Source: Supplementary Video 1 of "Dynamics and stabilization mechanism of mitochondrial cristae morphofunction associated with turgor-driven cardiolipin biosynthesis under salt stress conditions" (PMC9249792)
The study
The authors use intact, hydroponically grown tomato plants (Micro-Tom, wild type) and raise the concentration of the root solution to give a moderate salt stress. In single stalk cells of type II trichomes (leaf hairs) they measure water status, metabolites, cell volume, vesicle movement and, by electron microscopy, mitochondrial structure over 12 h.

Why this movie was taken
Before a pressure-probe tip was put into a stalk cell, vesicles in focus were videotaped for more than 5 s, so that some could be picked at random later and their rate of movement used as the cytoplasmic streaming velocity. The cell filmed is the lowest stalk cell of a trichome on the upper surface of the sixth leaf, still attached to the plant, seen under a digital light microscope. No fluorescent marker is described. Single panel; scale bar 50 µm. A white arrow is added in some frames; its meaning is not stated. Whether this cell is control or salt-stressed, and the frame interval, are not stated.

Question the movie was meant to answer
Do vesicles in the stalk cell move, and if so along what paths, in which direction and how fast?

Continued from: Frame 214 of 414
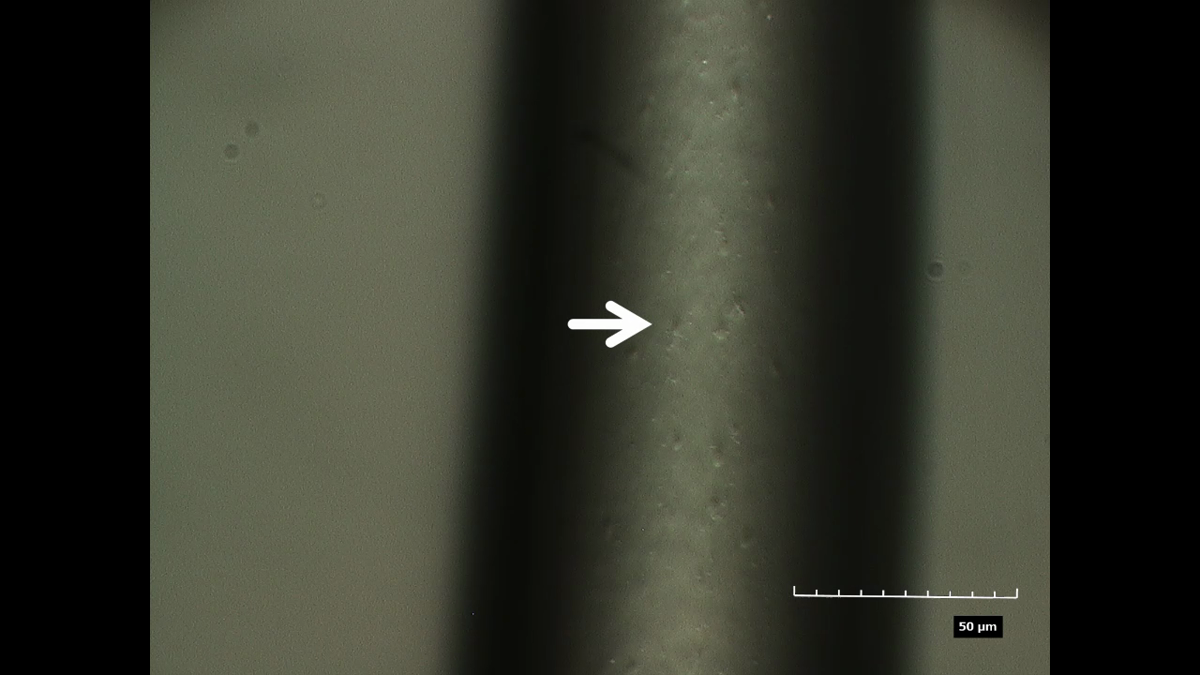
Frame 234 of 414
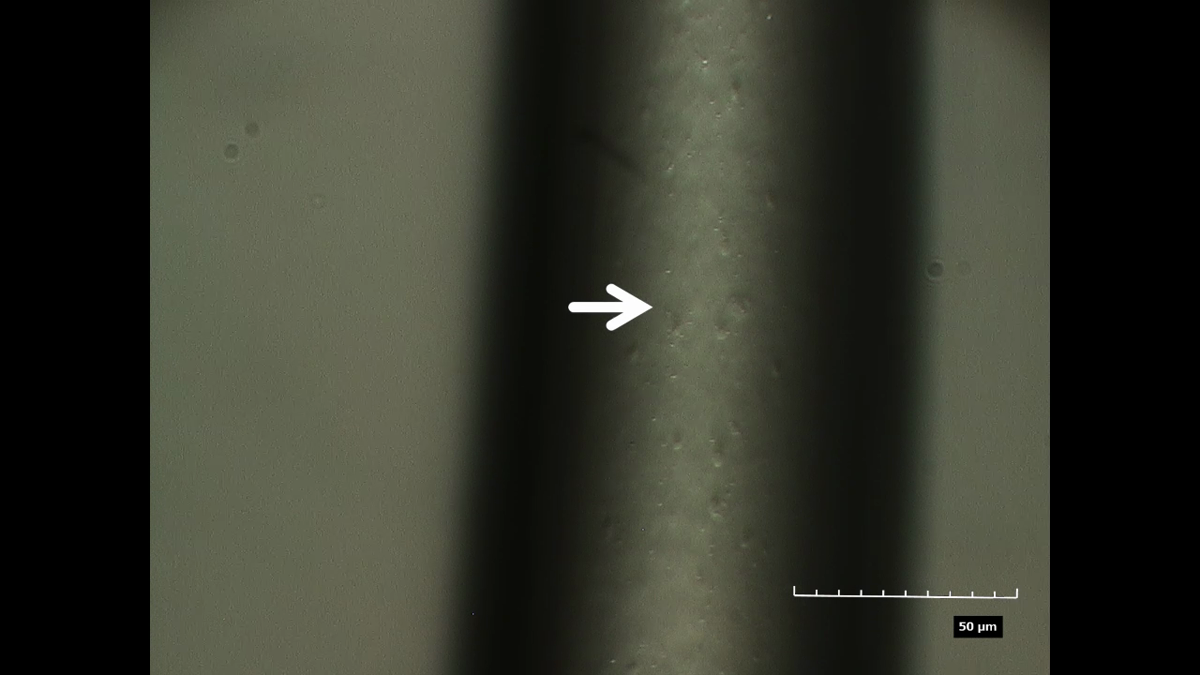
The marked vesicle clears the dark-edged body. For about eight frames beside it the vesicle slows to less than half its usual pace, then it speeds up to nearly 0.3 µm per frame and ends about 4 µm farther on. The body hinders it briefly without stopping or diverting it, as expected if the actin bundle skirts the body and crowding adds drag. A motor detaching and re-engaging there would look the same.

The run now totals about 30 µm without a reversal. If the movie plays at 30 frames per second, that takes about 4 s, in which free diffusion would carry a micrometre-sized particle only a couple of micrometres. Myosin XI walks toward the plus end of actin (PMC3209465), so a run this long suggests a bundle of uniform polarity.

Two followers approach the same body in its wake. A bright speck about 9 µm ahead of the vesicle holds its place.

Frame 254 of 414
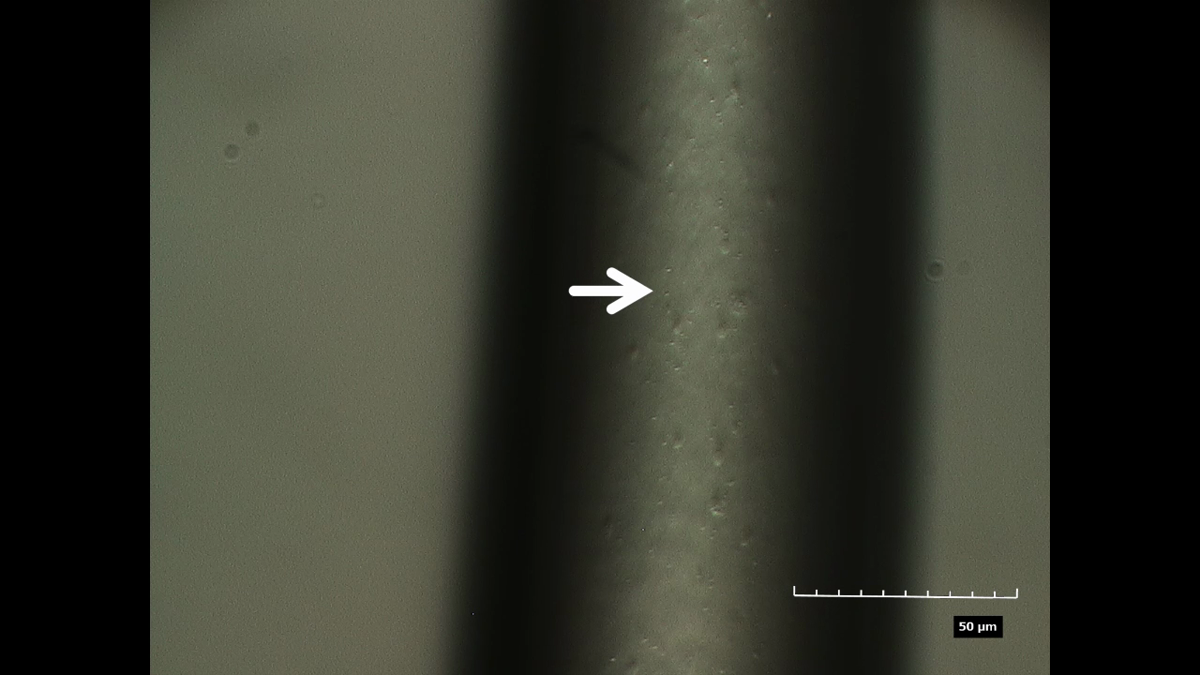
The marked vesicle runs on clearly, advancing about 4 µm at 0.2 µm per frame toward the stationary bright speck, now some 5 µm ahead. Its pace is the average for the cell, so it is not slowing progressively; its speed has varied with place, fastest early and slowest beside the dark-edged body.

Two vesicles behind it, about 1 µm apart, go past the dark-edged body by the same route. Three vesicles in succession taking one line past one obstacle is good evidence for a fixed track, most likely an actin bundle, rather than for independent wandering.

In the other lanes small vesicles keep moving, again all in the same direction, and traffic is about as heavy as at the start. The larger bodies now stay put, including the one in the cluster that had been creeping.

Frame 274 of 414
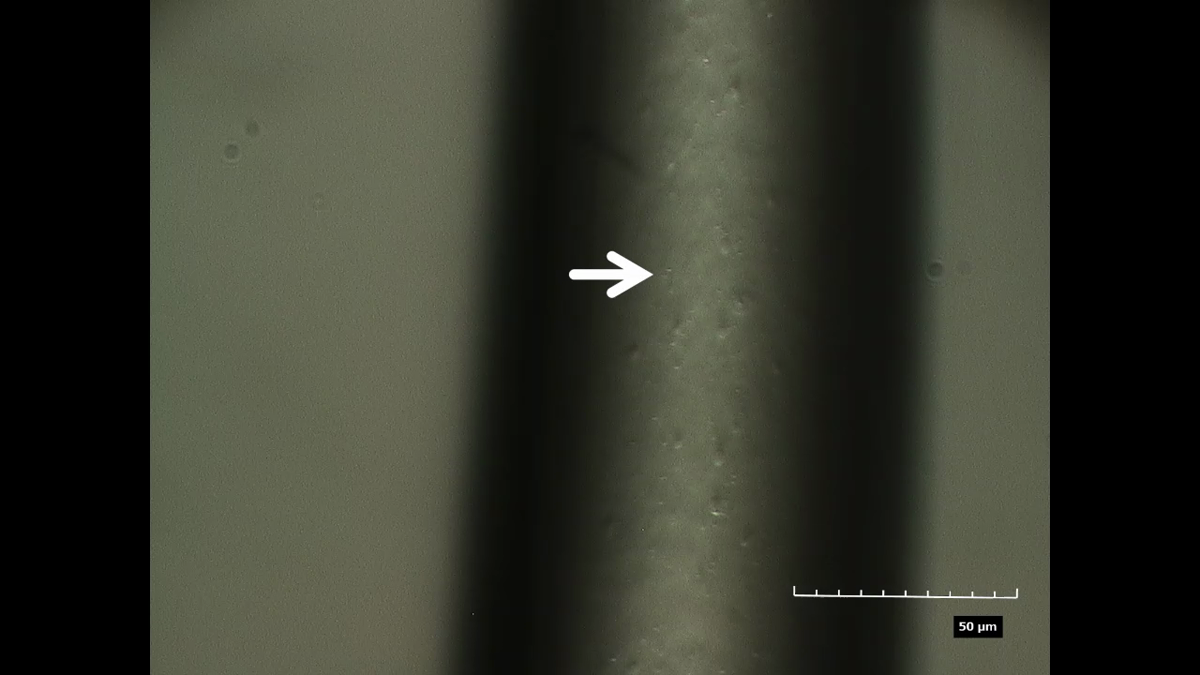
The marked vesicle closes on the stationary bright speck, covering nearly 4 µm at about 0.19 µm per frame and bending slightly to one side of the file as it does so. By the end it is only 1–2 µm short of the speck's level and lies beside its path rather than directly behind it. It stays separable from the speck in most frames, although fine detail softens.

A brighter follower keeps up about 3.5 µm behind, moving at least as fast. The bend suggests that the first vesicle has shifted to a neighbouring filament or strand, while the follower holds the original line.

This sets up a comparison. If the speck or its surroundings block the route, both vesicles should stop; if the two are on different tracks, their fates may differ. The cluster and larger bodies do not move.

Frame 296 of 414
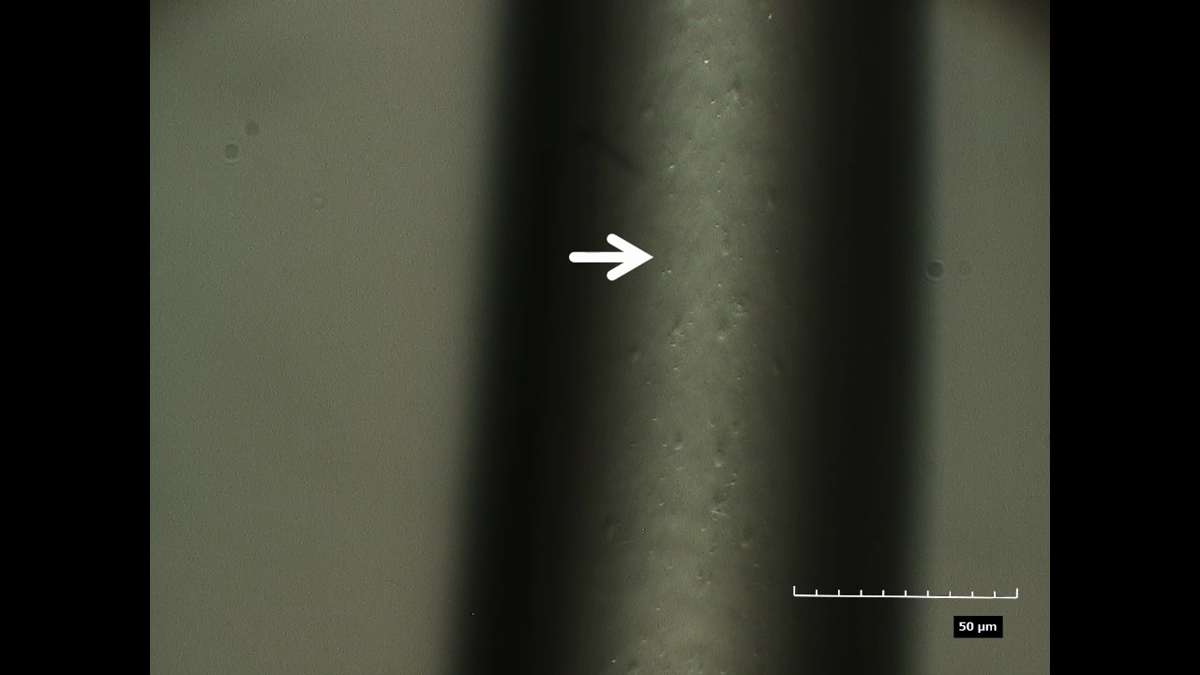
The marked vesicle nearly halts. It drifts about 1 µm and then sits about 2 µm to one side of the stationary bright speck for some fifteen frames, while the arrow moves on without it to a point 3 µm beyond the speck where no vesicle can be seen. The brighter follower keeps its pace of about 0.2 µm per frame, covers some 5 µm on the original line and reaches the speck, where the two merge.

One vesicle stopping while another continues only a couple of micrometres away argues against a uniform current and against a cell-wide loss of energy. The halted vesicle probably lost its motors' grip, reached the end of its filament or became tethered, perhaps after its sideways shift. Small vesicles in other lanes still move, all in the same direction.

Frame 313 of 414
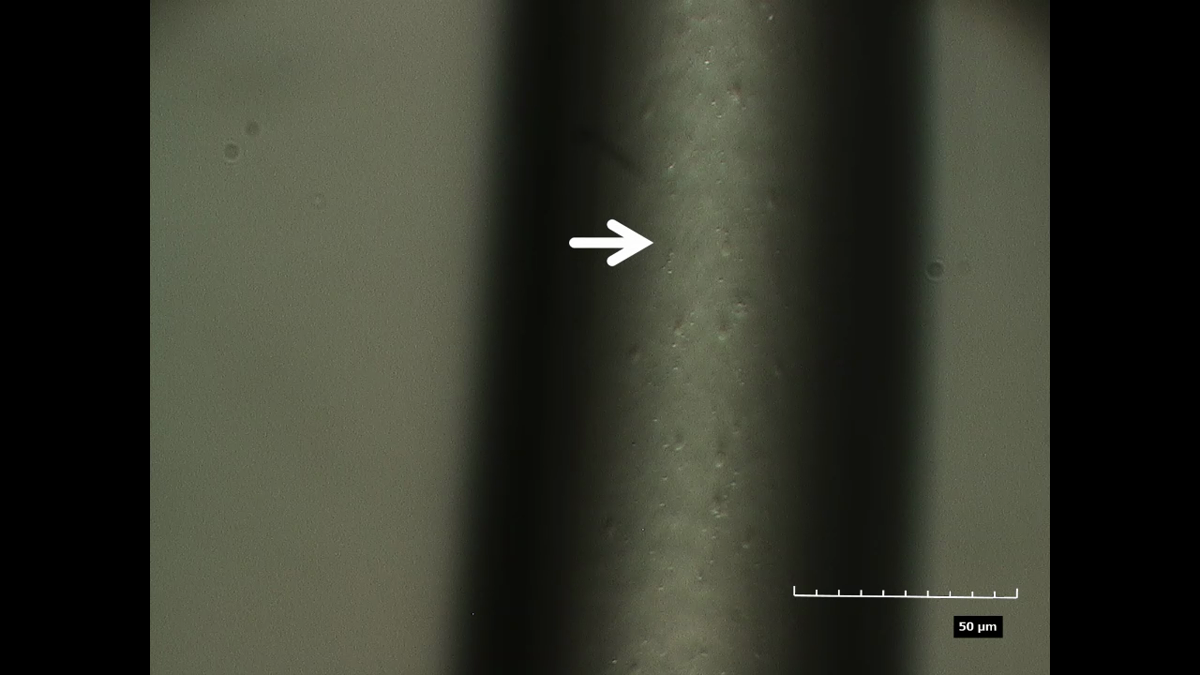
The brighter follower emerges beyond the bright speck and runs ahead, so it has overtaken the vesicle the arrow first marked. It ends about 4 µm past the speck, at roughly 0.24 µm per frame, with another vesicle 1–2 µm behind it. The first vesicle only creeps, by about 1 µm, beside the speck.

The arrow tip is about 2.5 µm ahead of the new leader and has no vesicle of its own, so it no longer reports one vesicle's position. Its smooth advance hides a halt by one vesicle and a pass by another.

This shows that the lane itself is still usable and that stopping is a property of the individual vesicle. Motor detachment or a switch to a poor track would fit. The stationary speck has not hindered the traffic for long, so it is probably beside or outside the track.

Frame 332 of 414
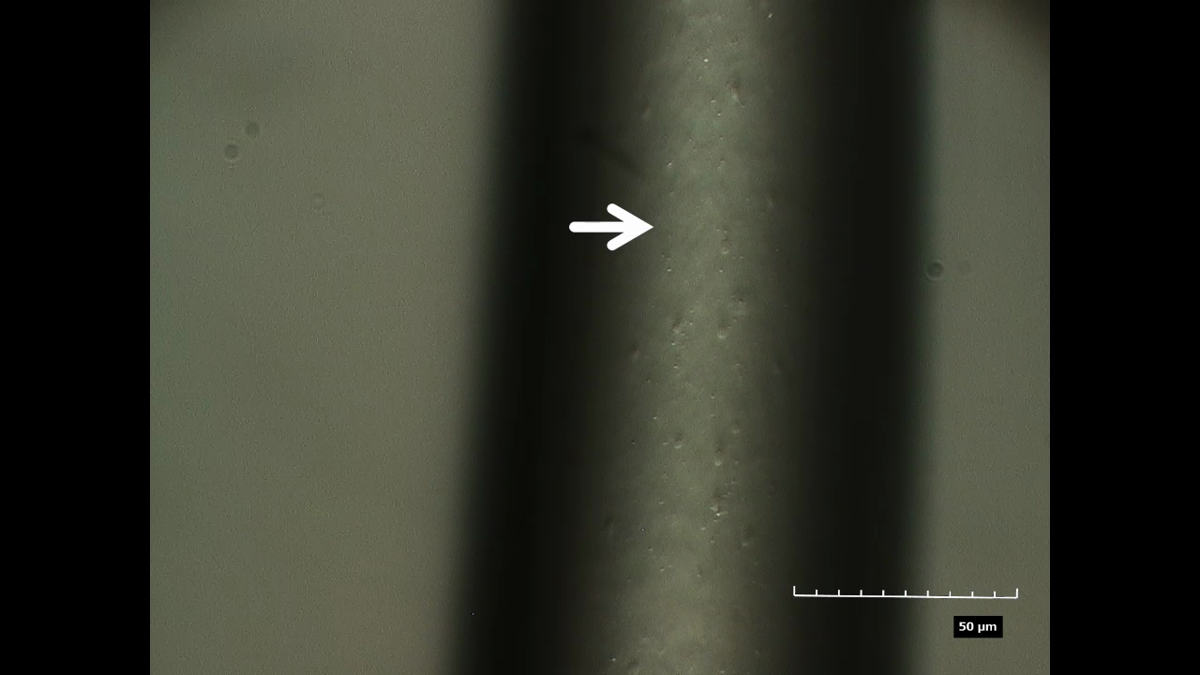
The vesicle that overtook keeps running along the cell's axis, about 3 µm farther at 0.16 µm per frame, to nearly 7 µm beyond the bright speck. It trails the arrow tip by some 2–3 µm. The vesicle just behind it does not follow: it slows and settles about 2.5 µm past the speck. The vesicle first marked creeps up alongside that one, moving about 2.5 µm.

Three vesicles that came up the same file now behave in three ways: running, halted and creeping. Streaming in this cell is therefore made of individual runs and stops. An average speed drawn only from moving vesicles will exceed the mean for all of them, and changes in how often vesicles stop could alter delivery without any change in motor speed.

Traffic in other lanes goes the same way, although fewer vesicles can be followed now.

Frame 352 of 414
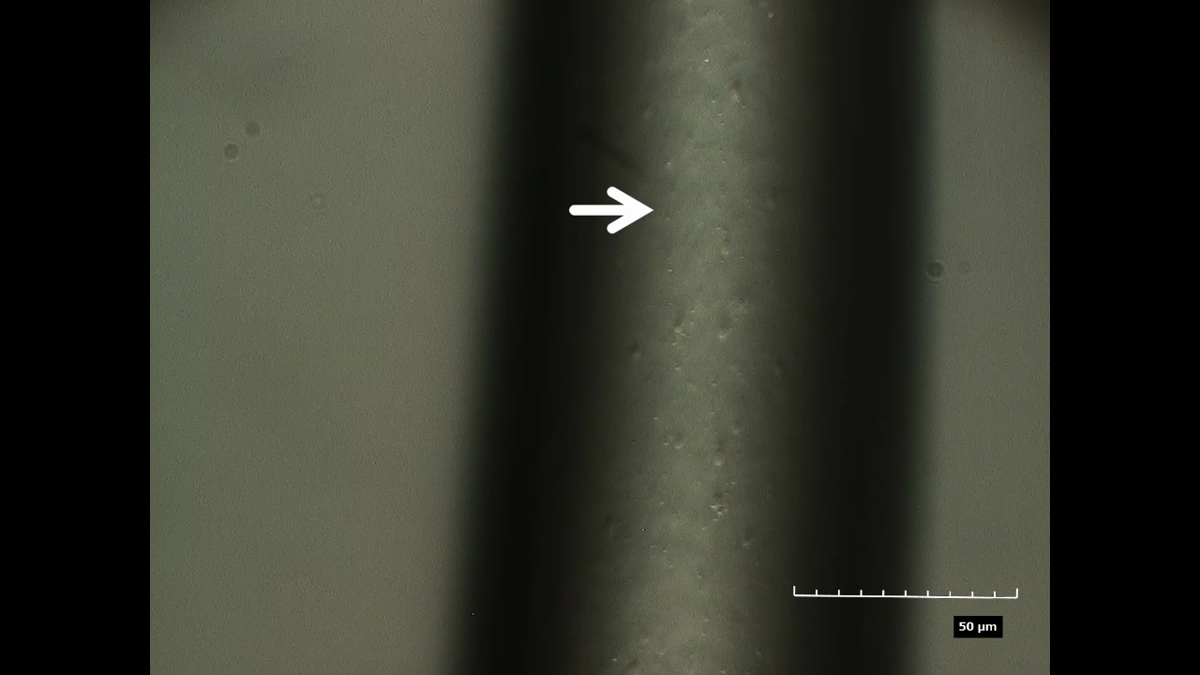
The leading vesicle covers about 4.5 µm at roughly 0.22 µm per frame and can be followed for most of the stretch, about 2 µm behind the arrow tip. It is now some 11 µm beyond the bright speck, on a straight lengthwise course. The two vesicles left near the speck hardly advance.

If the movie plays at 30 frames per second, the vesicle moves at 6–7 µm/s. Tobacco myosin XI moves at about 7 µm/s along actin in vitro (PMC3209465), so the motor could account for this, but organelles in Nicotiana benthamiana leaf cells average 0.6–1.5 µm/s and the fastest myosin-bound compartment about 3 µm/s (PMC4591342). This would be brisk streaming, as a long hair cell may need.

In a lane on the other side of the readable strip, another vesicle rests for about twenty frames, a reminder that pauses are common.

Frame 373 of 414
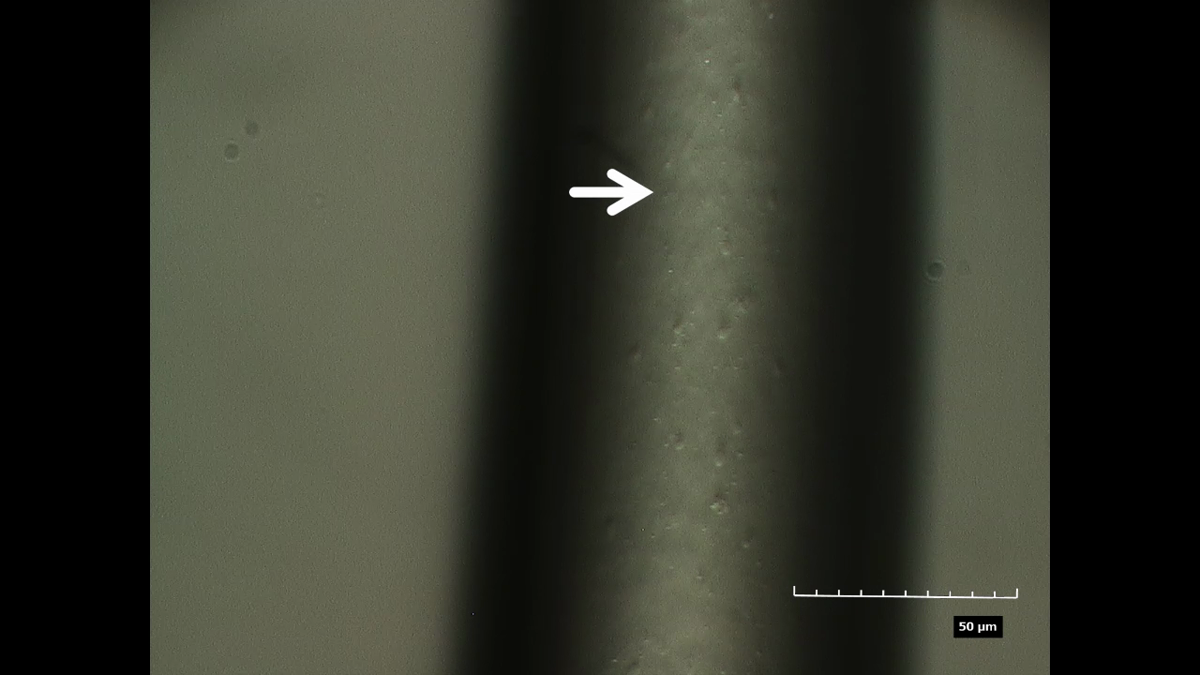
The leading vesicle runs on, covering about 4.5 µm at 0.2 µm per frame, and is some 16 µm beyond the bright speck. It is distinct until the fine particles blur near the end, and the gap to the arrow tip shrinks to about 1.5 µm. In the lane across the strip, the vesicle that had been resting sets off again in the same direction as before, as expected if its motors re-engage the same track.

The fixed bodies need a careful reading. Many sharp specks and most larger bodies do not move measurably, which anchored organelles could do, but so could deposits or bumps on the outer wall. Their stillness does not show how much of the cytoplasm is moving. The stronger evidence for selectivity comes from vesicles in one file that run, halt and creep side by side.

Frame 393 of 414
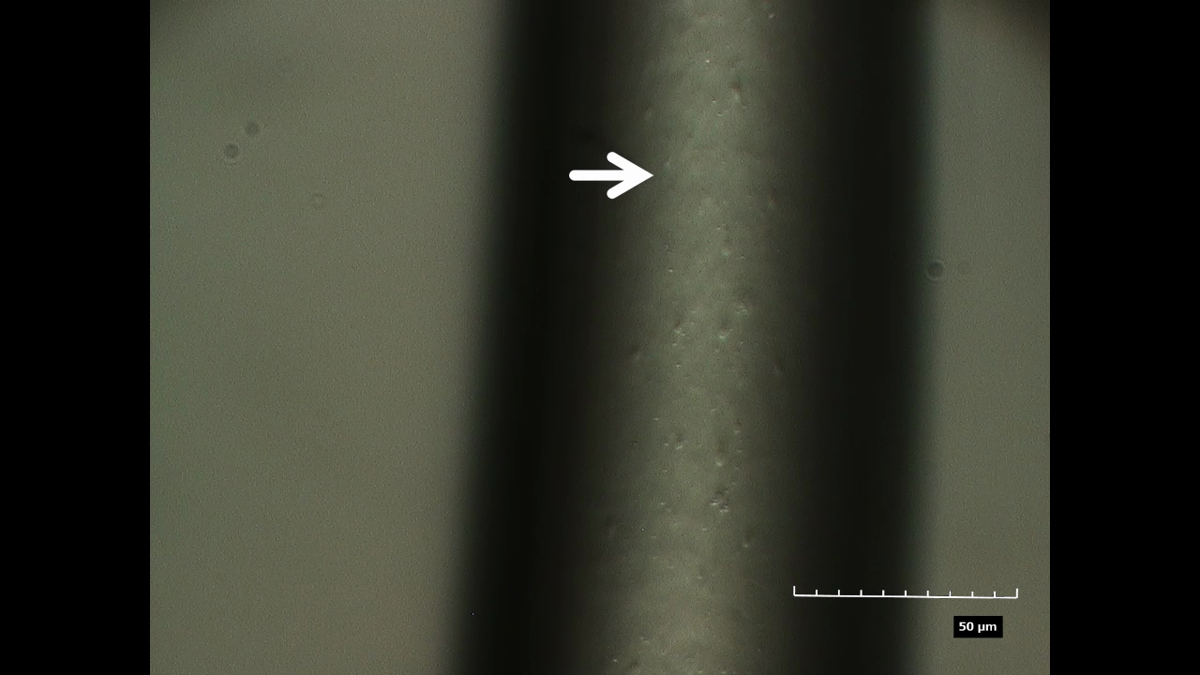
The leading vesicle is probably still running lengthwise, though it has become faint. It advances an estimated 3.5–4 µm, just under 0.2 µm per frame, and the gap to the arrow tip narrows to about 1.5 µm, so the arrow and vesicle are converging. It is heading for a larger, bright, soft-edged body that has stayed near the edge of the readable strip.

The vesicle first marked by the arrow has stopped, close to the neighbour that settled earlier, about 5 µm past the bright speck. That two vesicles end up parked near one place suggests a gap in the track or a local tether, though two cases are few.

Fewer vesicles can be followed across the strip than at the start, but those that can still move in the common direction. Softer focus could account for the drop, so it does not show streaming fading.

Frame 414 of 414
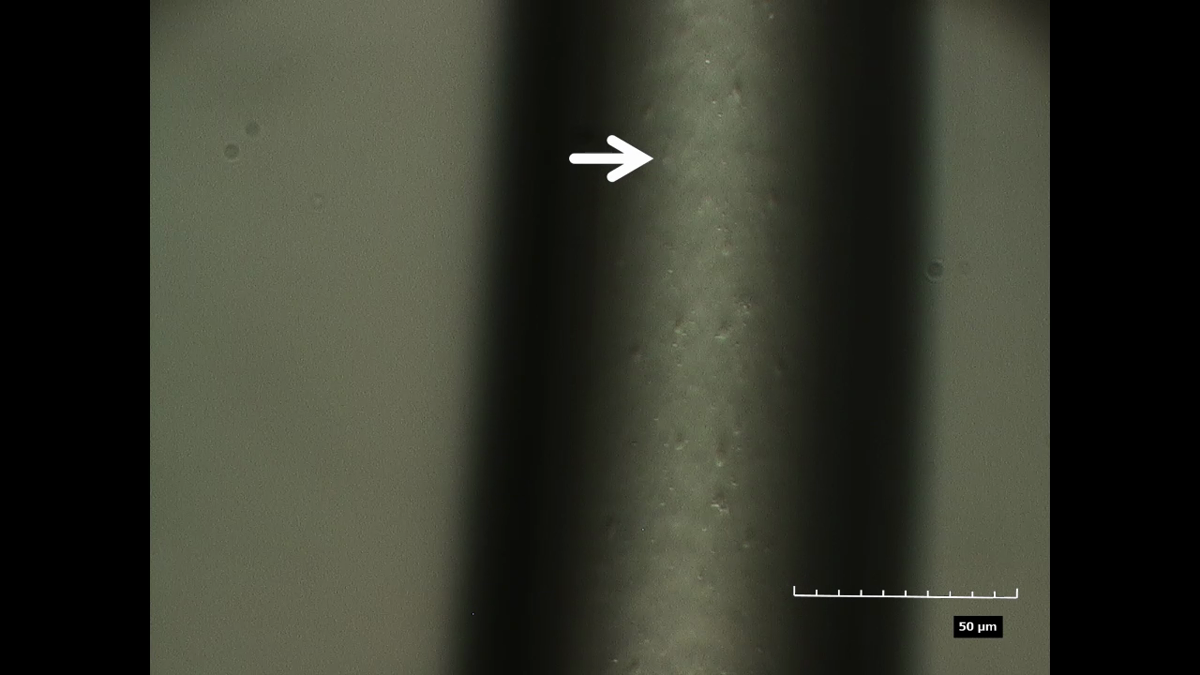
The cell is still streaming when the movie ends. The leading vesicle, faint by now, covers its last few micrometres and merges with the larger soft-edged body beside the arrow tip, where it is lost; the image cannot show whether it stops, fuses or passes. The arrow has travelled about 64 µm in all, but it followed one vesicle until that vesicle stalled and ends on another, so its path is not a single run.

Other vesicles, in their own lanes, keep moving the same way. The cell narrows in that direction, from about 106 to 96 µm, and cell width falls along the file in type II trichomes (PMC6812842), so the traffic is probably heading away from the leaf. Material must return somewhere, perhaps at other depths or on the dark flanks, which cannot be read.

One cell of unstated treatment cannot show whether salt stress changes streaming.

